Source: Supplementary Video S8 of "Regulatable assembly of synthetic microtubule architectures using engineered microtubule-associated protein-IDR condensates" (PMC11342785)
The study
The authors build synthetic proteins that pair a microtubule-binding part, from the oligodendrocyte protein TPPP, with unrelated disordered sequences that form condensates, and test how these affect microtubules in vitro and in living mouse NIH3T3 fibroblasts.

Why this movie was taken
It belongs to a series varying the TPPP part while keeping the condensate part the same. Cells express TPPP-CORE-FKBP (only the folded domain, residues 45–166, without its flanking disordered regions; tagged with tagBFP, not among the colours listed) and FRB-DDX4-PixD/PixE, designed to form droplet hubs. Rapamycin links FKBP to FRB; when it was added relative to the clock is not stated. Red: FusionRed, on the DDX4-PixD component. Green: SiR-tubulin, a live microtubule stain. Yellow or orange in the merge: both signals. Live wide-field imaging, 60x objective. The movie opens with a text card; the last frame is a single merged view. The printed clock ends at 16:30:00, apparently h:min:s; the frame interval is not stated. Scale bar 20 µm.

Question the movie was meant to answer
Does the distribution of the FusionRed component or of the microtubules change over time in these cells, and if so how and where?

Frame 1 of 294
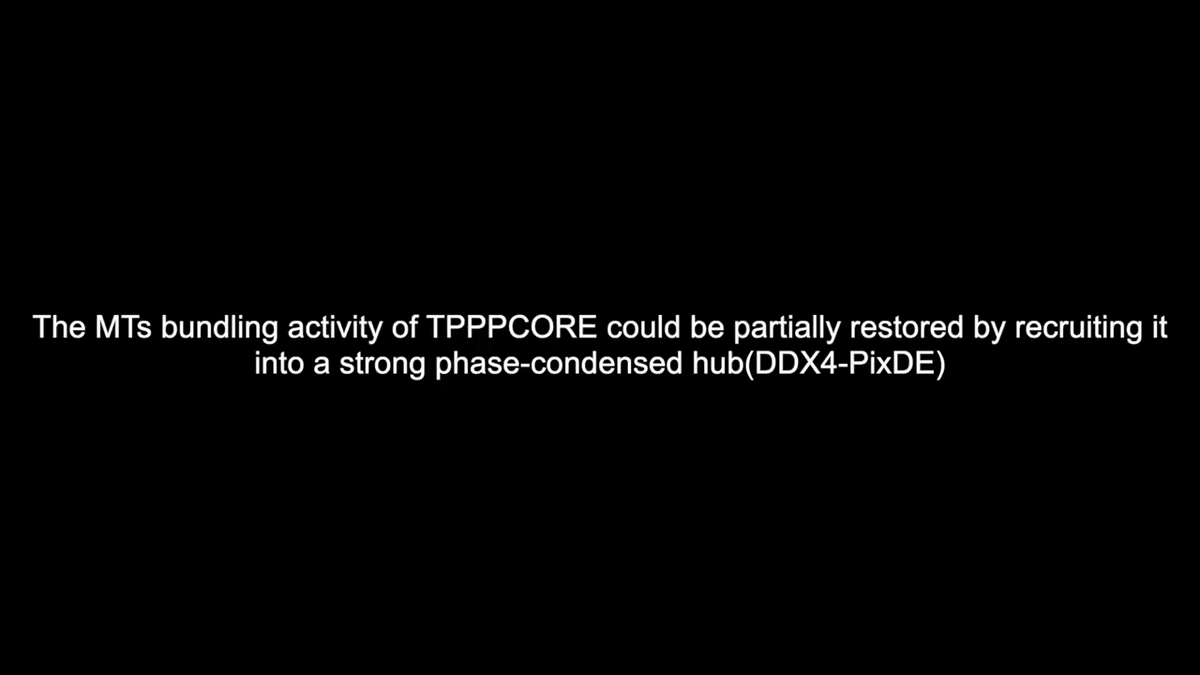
The system is the microtubule network of mouse fibroblasts, challenged with a bundling protein assembled on demand. Fibroblast microtubules normally radiate from around the nucleus as mostly separate, dynamic filaments, which grow and shrink while supporting transport and cell shape. In oligodendrocytes, TPPP binds and bundles microtubules. Other work places its microtubule-binding sites in the two disordered flanks and its self-association in the core; a nearly identical core fragment neither bound nor bundled microtubules in vitro (PMC4542545). The construct here keeps only that core, so any grip it has on microtubules is probably very weak.

The experiment supplies multivalency from elsewhere. The disordered DDX4 sequence favours condensation, and PixD and PixE, known from cyanobacteria to co-assemble into large oligomers, should gather many copies into droplet hubs. Rapamycin joins FKBP on the core to FRB on the hub, so each hub could add up many very weak contacts. If that suffices, FusionRed should move from droplets onto microtubules, and SiR-tubulin should report thicker, fewer bundles. SiR-tubulin is a taxane-based stain that can itself stabilise microtubules, so some bundling could have another source.

The state of the cells cannot yet be judged: this frame is a text card showing no cells. Its statement that hub recruitment "partially" restores bundling is the authors' conclusion, which the coming frames must support.

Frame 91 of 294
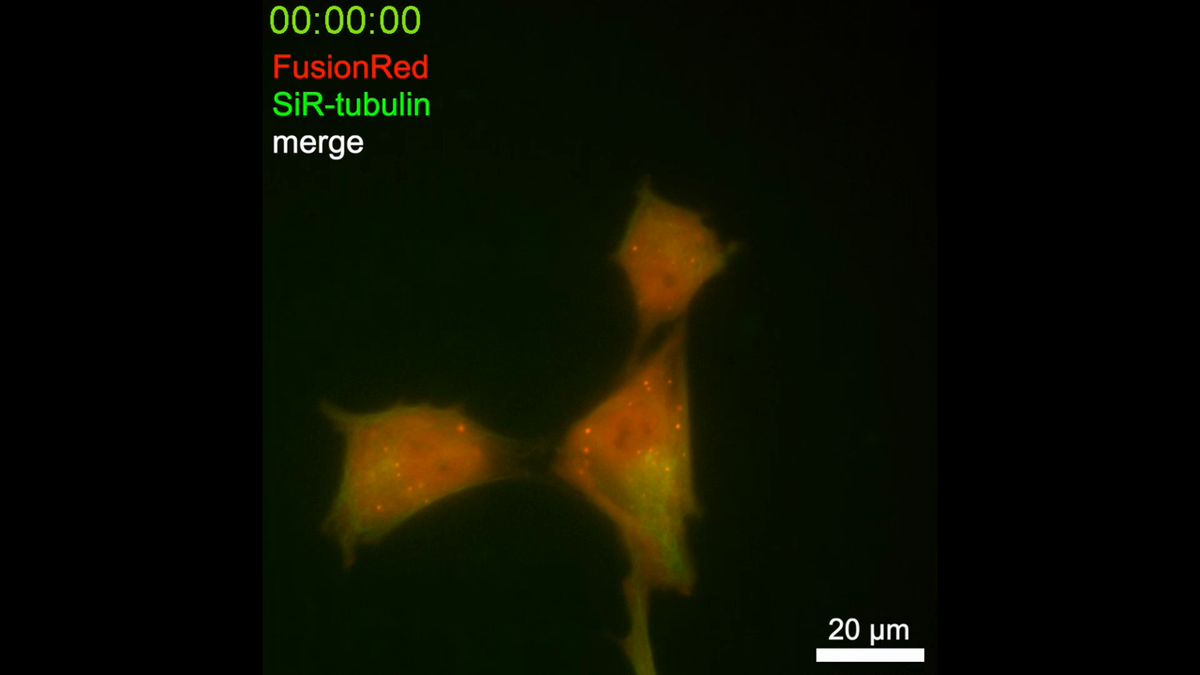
At the start of the clock, the hubs have only partly condensed and the microtubules show no clear bundling. In all three fibroblasts most FusionRed is spread through the cell, with a few roughly micrometre-sized puncta, mostly in the cytoplasm. The diffuse pool appears to fill the nucleus too, around darker spots that are probably nucleoli, so much DDX4-PixD is probably soluble or in assemblies too small to resolve. The puncta are presumably hubs where PixD–PixE assembly and DDX4 attraction have concentrated the protein.

SiR-tubulin is densest beside the nucleus in the two lower cells, probably around the microtubule-organizing centre, and fine, wispy fibres run from there toward the edge. FusionRed traces no filaments, so the hubs are not detectably coating microtubules; wide-field haze could hide weak binding. This looks like the state before rapamycin linkage takes effect, but the frame cannot show whether the drug is already present.

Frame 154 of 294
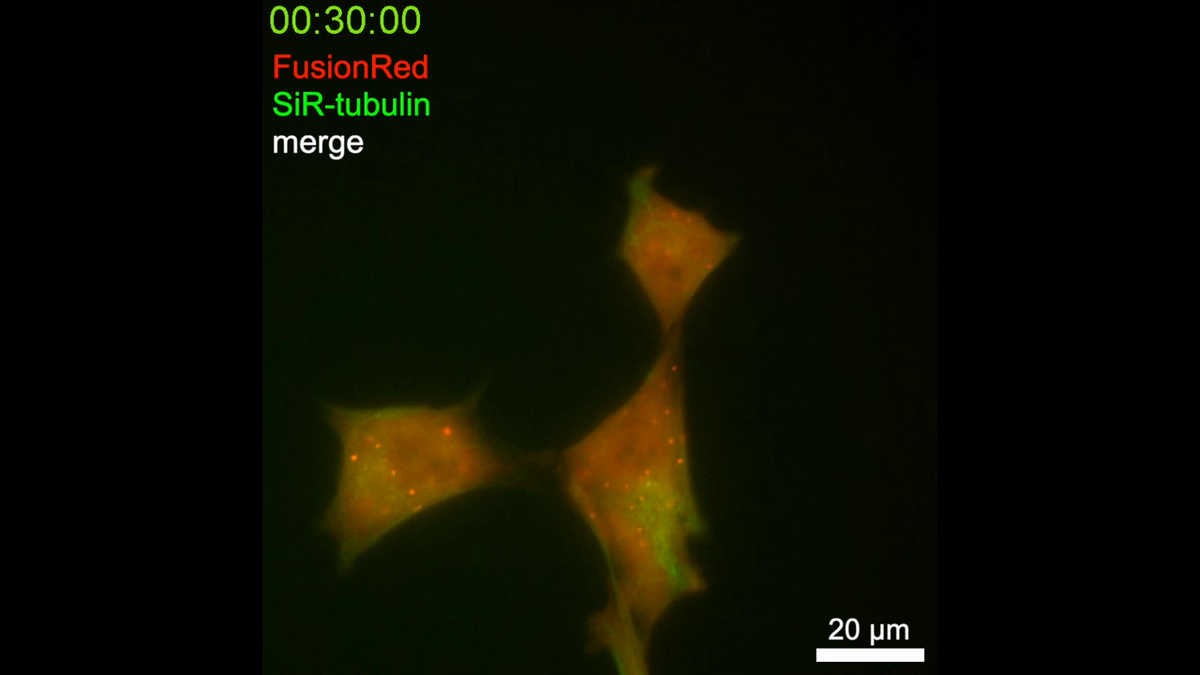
Within the first half hour FusionRed begins to drain from the nuclei, while the hubs become somewhat more conspicuous and do not spread along microtubules. Nuclear FusionRed falls by about 13–15% in all three cells, with little loss from the cytoplasm, so the ratio of nucleus to cytoplasm drops from about 1.2–1.3 to near 1. General bleaching would dim both alike, so protein is probably leaving the nuclei or being held outside them. If rapamycin is present, linkage to TPPP-CORE could retain it in the cytoplasm. In the left cell a few puncta look larger and brighter, so hubs may be growing by recruiting soluble DDX4-PixD or by fusing. The clock advances in a single step here, so individual puncta cannot be followed and fusion cannot be claimed.

SiR-tubulin stands out more beside the nucleus and toward the lower edge of the central cell, but still as wispy, mesh-like fibres, not thick bundles. Continued dye uptake could explain that as well as local microtubule gathering. Meanwhile the fibroblasts remain motile: the left cell extends a thin process, the upper cell reshapes its far edge, and its contact with the central cell narrows, so some redistribution probably reflects ordinary shape change.

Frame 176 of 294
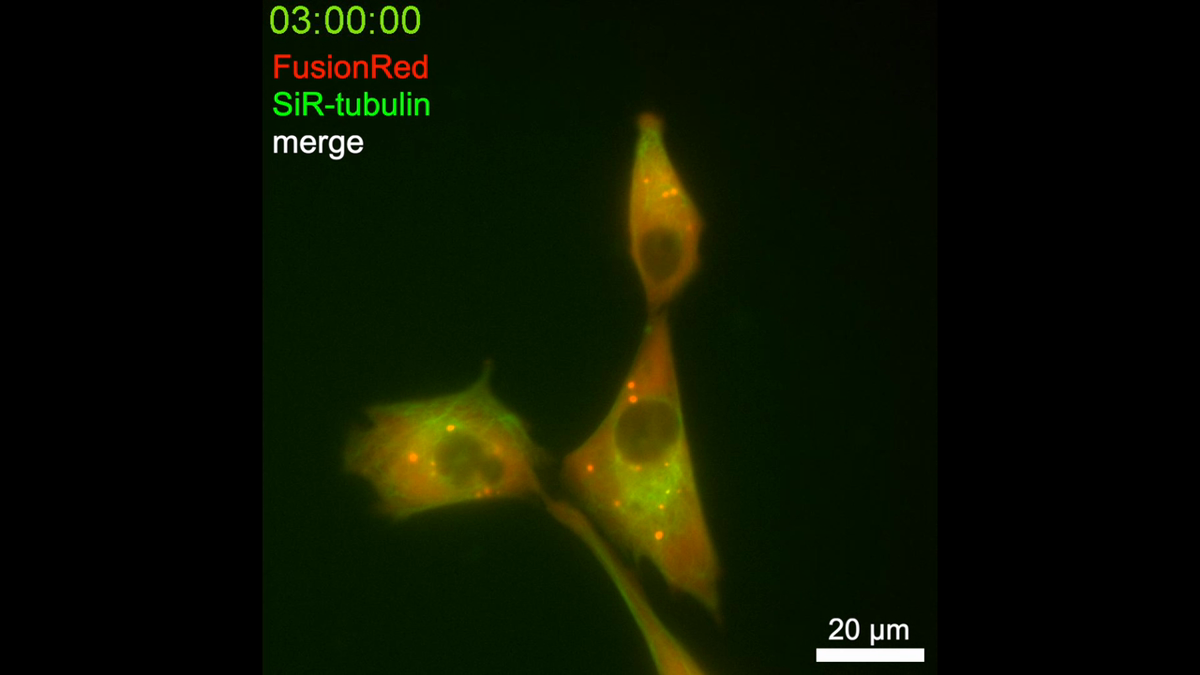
The hub protein is leaving the nuclei, or being kept out of them. The upper and left nuclei are already darker than their cytoplasm at one hour, the central one clearly by one and a half, and by two hours all three hold only about 0.6–0.7 of the cytoplasmic level, with a slower decline to three hours. Bleaching would not spare the cytoplasm, which keeps its brightness. Probable causes are rapamycin linkage to TPPP-CORE, or assemblies too large for nuclear pores. PixD–PixE oligomers come apart in blue light and re-form in the dark (PMC5899715), so slow reassembly after light exposure is another guess.

Hubs become much clearer at first, then fewer in the left cell, with several near nuclei. That fits coarsening by fusion or exchange, though half-hour steps hide any merger. Some puncta look yellow over dense microtubules, but their SiR-tubulin excess stays a small, similar fraction of their FusionRed, as at the start, so overlap or bleed-through is likelier than tubulin uptake.

Microtubules gather more strongly around the nuclei, and curved fibres appear along the left cell's upper edge, suggesting modest bundling; dye uptake could contribute. FusionRed still traces no distinct filaments. Meanwhile the upper cell narrows into a spindle, and a neighbour's long process reaches the left cell.

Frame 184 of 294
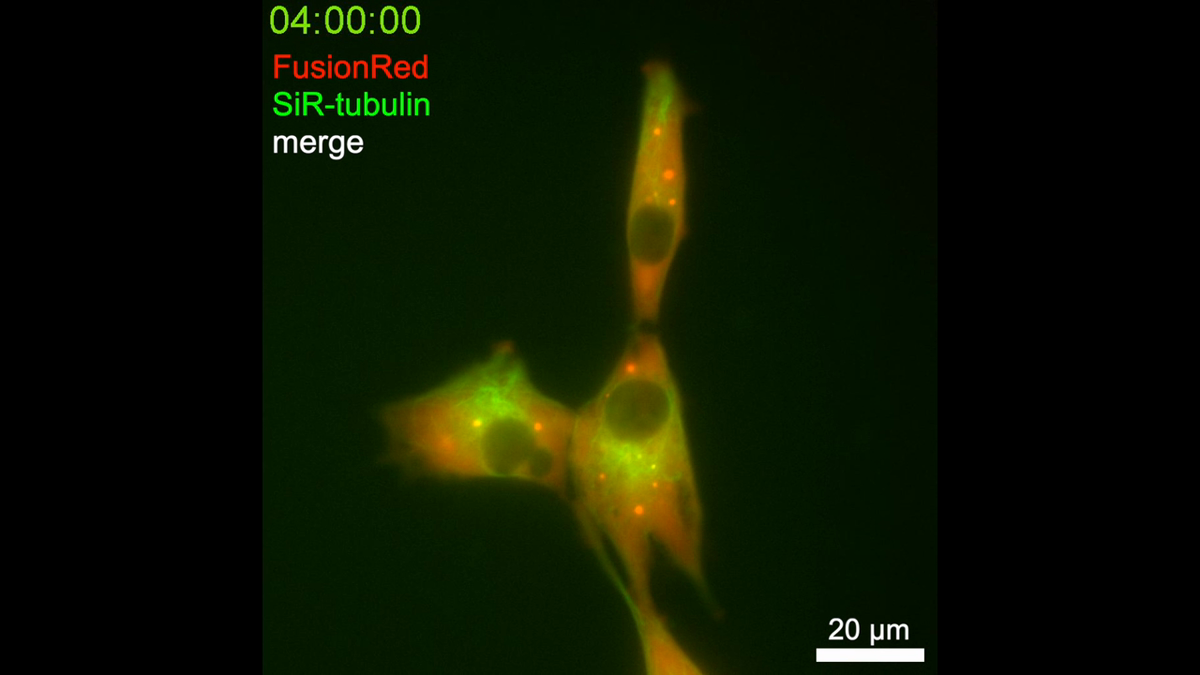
The microtubules are collecting into one dense, tangled patch beside each lower nucleus, while most of the hub protein stays outside it. In the left cell SiR-tubulin shifts from curved edge fibres to a compact mass between the nucleus and the upper protrusion; in the central cell it brightens below the nucleus. Weak crosslinking by hub-linked TPPP-CORE could do this, but so could centrosome-centred reorganisation as the cells reshape. Dye uptake surely adds to it, since mean SiR-tubulin in the cells has roughly doubled since the start. FusionRed remains diffuse in the outer cytoplasm and coats no filaments.

Two touching hubs above the central nucleus give way to one within half an hour, probably by fusion, and the left cell ends with fewer, yet the central cell keeps about the same number, so coarsening is not general. Puncta look yellow mainly over dense microtubules, which favours overlap over tubulin enrichment.

The left cell closes against its neighbour, the upper cell lengthens, and the central cell's rear splits into two tails, so motility persists. A small dark body beside the left nucleus also excludes FusionRed. It held the label at the start and emptied in step with that nucleus, so it is more likely a micronucleus or nuclear lobe than a vacuole.

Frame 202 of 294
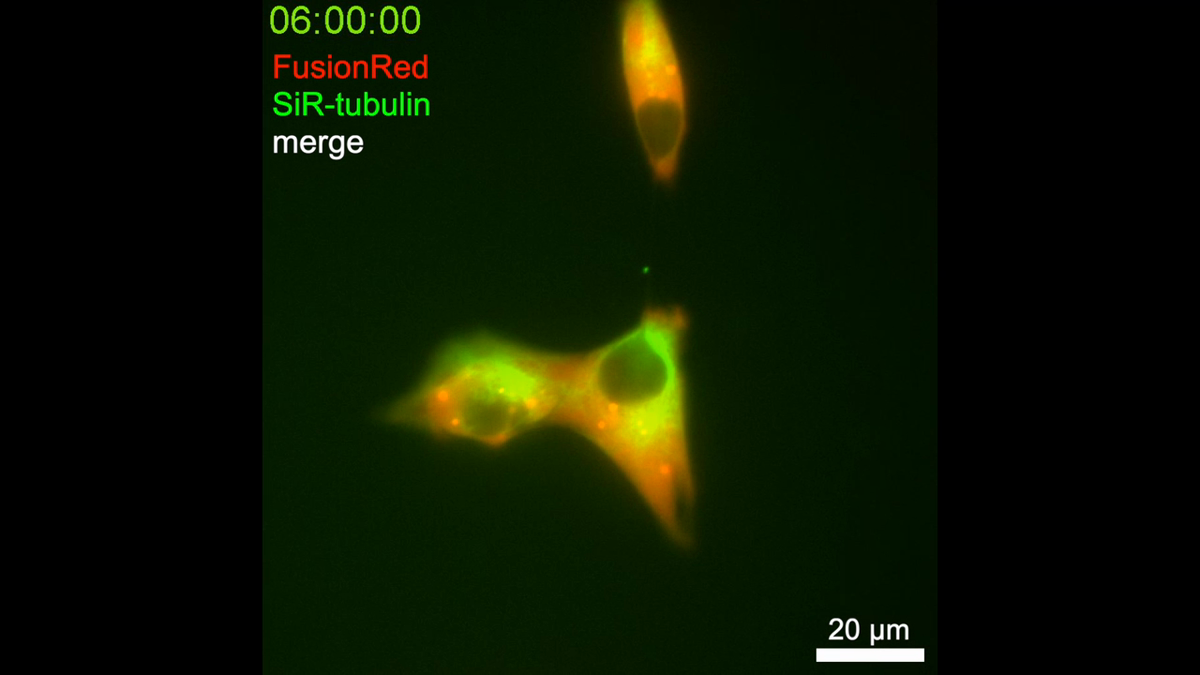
The central cell's microtubules now form a dense band around one side of the nucleus. SiR-tubulin first strengthens along that side by five hours, brightens by five and a half, and ends as a thick cap toward the upper tip. FusionRed does not concentrate along the band, so few hubs need be attached. Weak crosslinking remains possible, but microtubules squeezed between nucleus and cell edge would look similar. The left cell's perinuclear mass also brightens at six hours, as that cell contracts; thicker cytoplasm and defocus probably exaggerate this. Mean SiR-tubulin in the cells has now more than tripled since the start, so dye uptake is a large part of the rise, and the brightest cores reach the display ceiling, which hides any bundles inside them.

Both lower cells show at least as many puncta at four and a half to five hours as before, from new condensation or movement into focus. Nuclei still exclude FusionRed.

The upper cell abruptly pulls away by five hours, leaving a SiR-tubulin-positive speck on a faint thread that carries both labels down to the central cell and weakly up toward the departing one, as a retraction fibre would. The central cell then shortens its tails, and the lower neighbour withdraws from view.

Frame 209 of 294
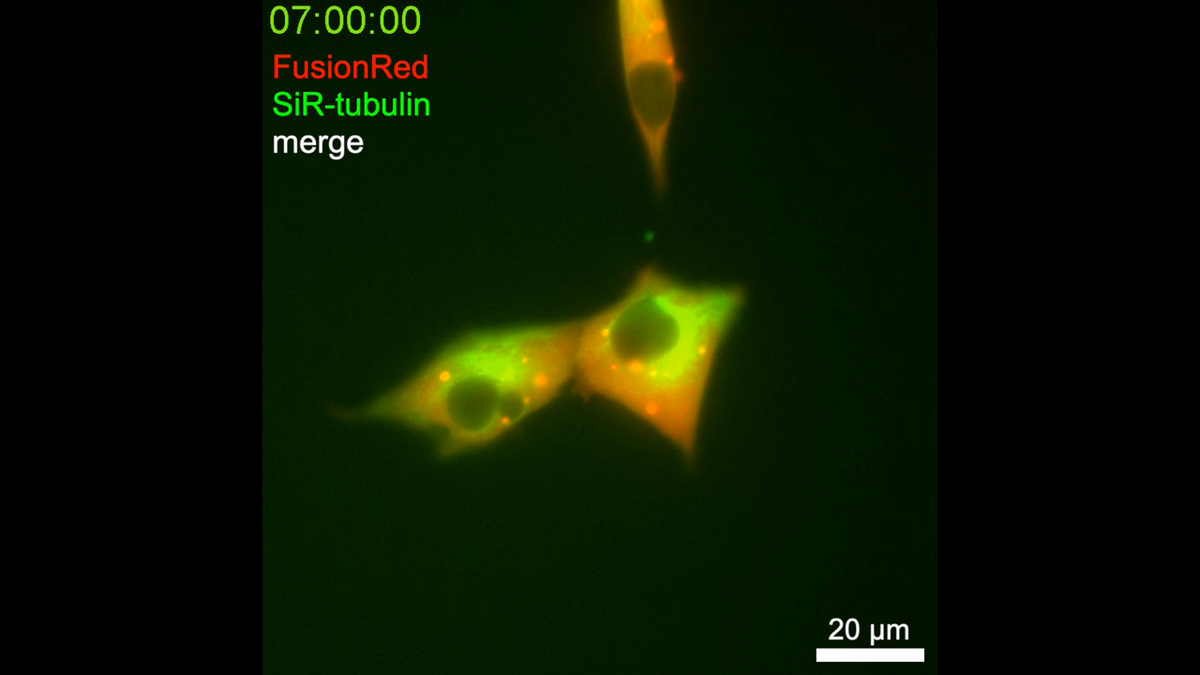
The central cell's microtubule band opens out as the cell widens, so much of it was probably crowding between nucleus and cell edge. SiR-tubulin spreads into a broad fan that fills a new pointed protrusion by seven hours, as the opposite tail shortens. A short, bright strip still hugs the nucleus and could be a real bundle or a centrosome-linked array. In the left cell, re-spreading loosens the compact mass into a mesh of wispy fibres, and microtubules extend into its outer process.

The hubs stay round and separate, and FusionRed still coats no filaments. Touching puncta above the left nucleus at six and a half hours become one round punctum by seven, consistent with liquid-like fusion. The small body beside that nucleus is now sharply outlined and as dark as it, which suits a micronucleus or nuclear lobe, although a vacuole remains possible.

The faint thread through the SiR-tubulin-positive speck still links the central cell toward the upper one at six and a half hours, and the upper cell's pointed tail starts to grow back toward it.

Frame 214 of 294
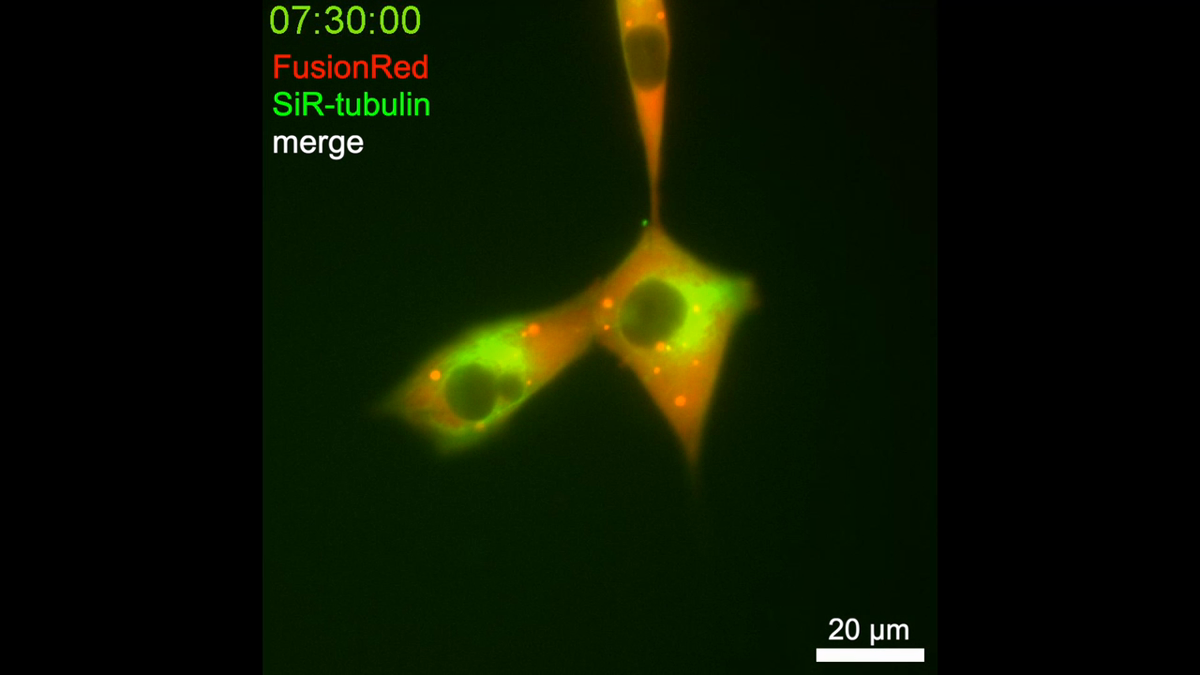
The upper and central cells reconnect, and their junction is filled mainly by hub protein rather than dense microtubules. The upper cell's tail lengthens into a thin strand meeting the central cell's newly raised tip, while its nucleus shifts away, so protrusion and pulling on a fresh contact could both contribute. The strand runs close to the line of the earlier faint thread, and the SiR-tubulin-positive speck that marked it now lies beside the junction, so a residual retraction fibre probably guided the reunion. FusionRed fills the strand evenly, as expected of a soluble pool; any microtubules inside are too sparse to stand out.

The central cell's short strip against the nucleus is no longer distinct and only the broad fan remains, which weakens my suggestion of a stable bundle there. The left cell's microtubules draw back into a denser patch by the nucleus as its outer process shortens, leaving the stretch toward its neighbour FusionRed-rich. Hubs remain round and off the filaments; some look sharper, probably from focus.

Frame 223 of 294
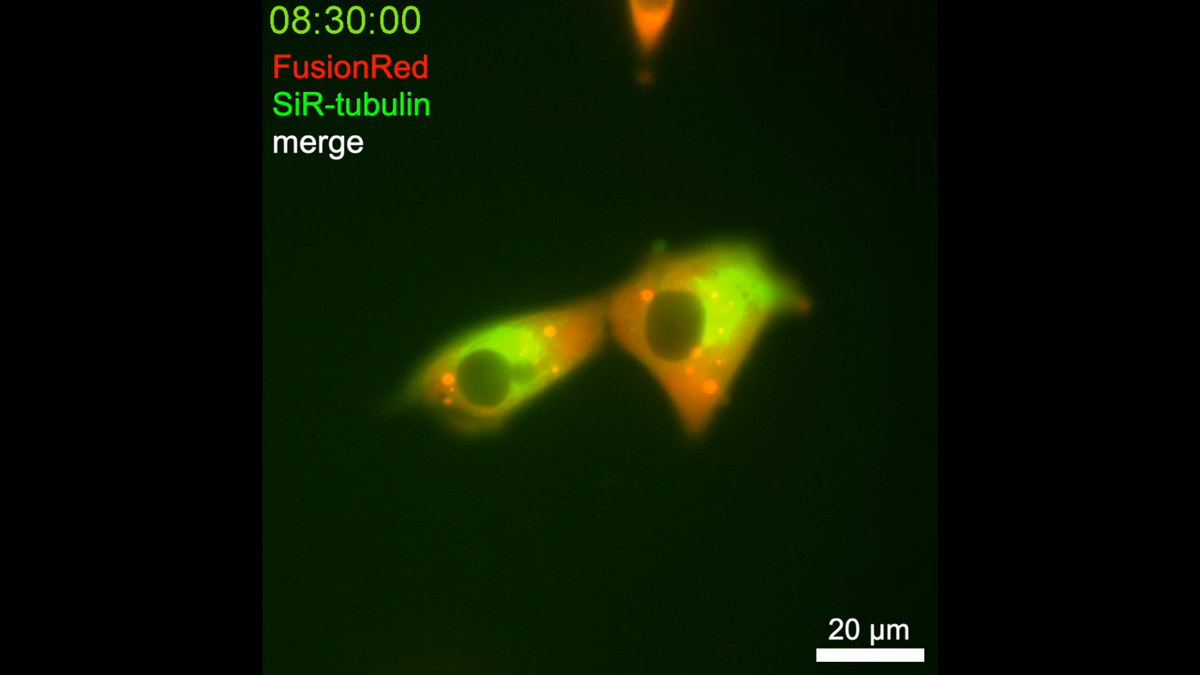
The central fibroblast is polarizing its microtubules toward one side, while its contact with the upper cell fails. By eight hours it pushes out a broad, rounded, SiR-tubulin-rich lobe. Half an hour later a dense mass fills the space between this side and the nucleus, whose facing edge looks flatter, and the opposite tail has shortened. Weak crosslinking by hub-linked TPPP-CORE could pack the array, but so could centrosome-centred polarity, thicker cytoplasm or defocus; no separate bundles are resolved.

FusionRed stays richest in the tail and on the far side of the nucleus, so the hub protein still does not follow the microtubules. The hubs remain round, and those in the tail look larger, which suggests growth or fusion.

The upper cell's strand first widens at its foot, then retracts by eight and a half hours, leaving a FusionRed-positive remnant, so the junction was transient. The SiR-tubulin-positive speck shifts with the central cell's edge, so what remains of the thread is probably anchored to that cell.

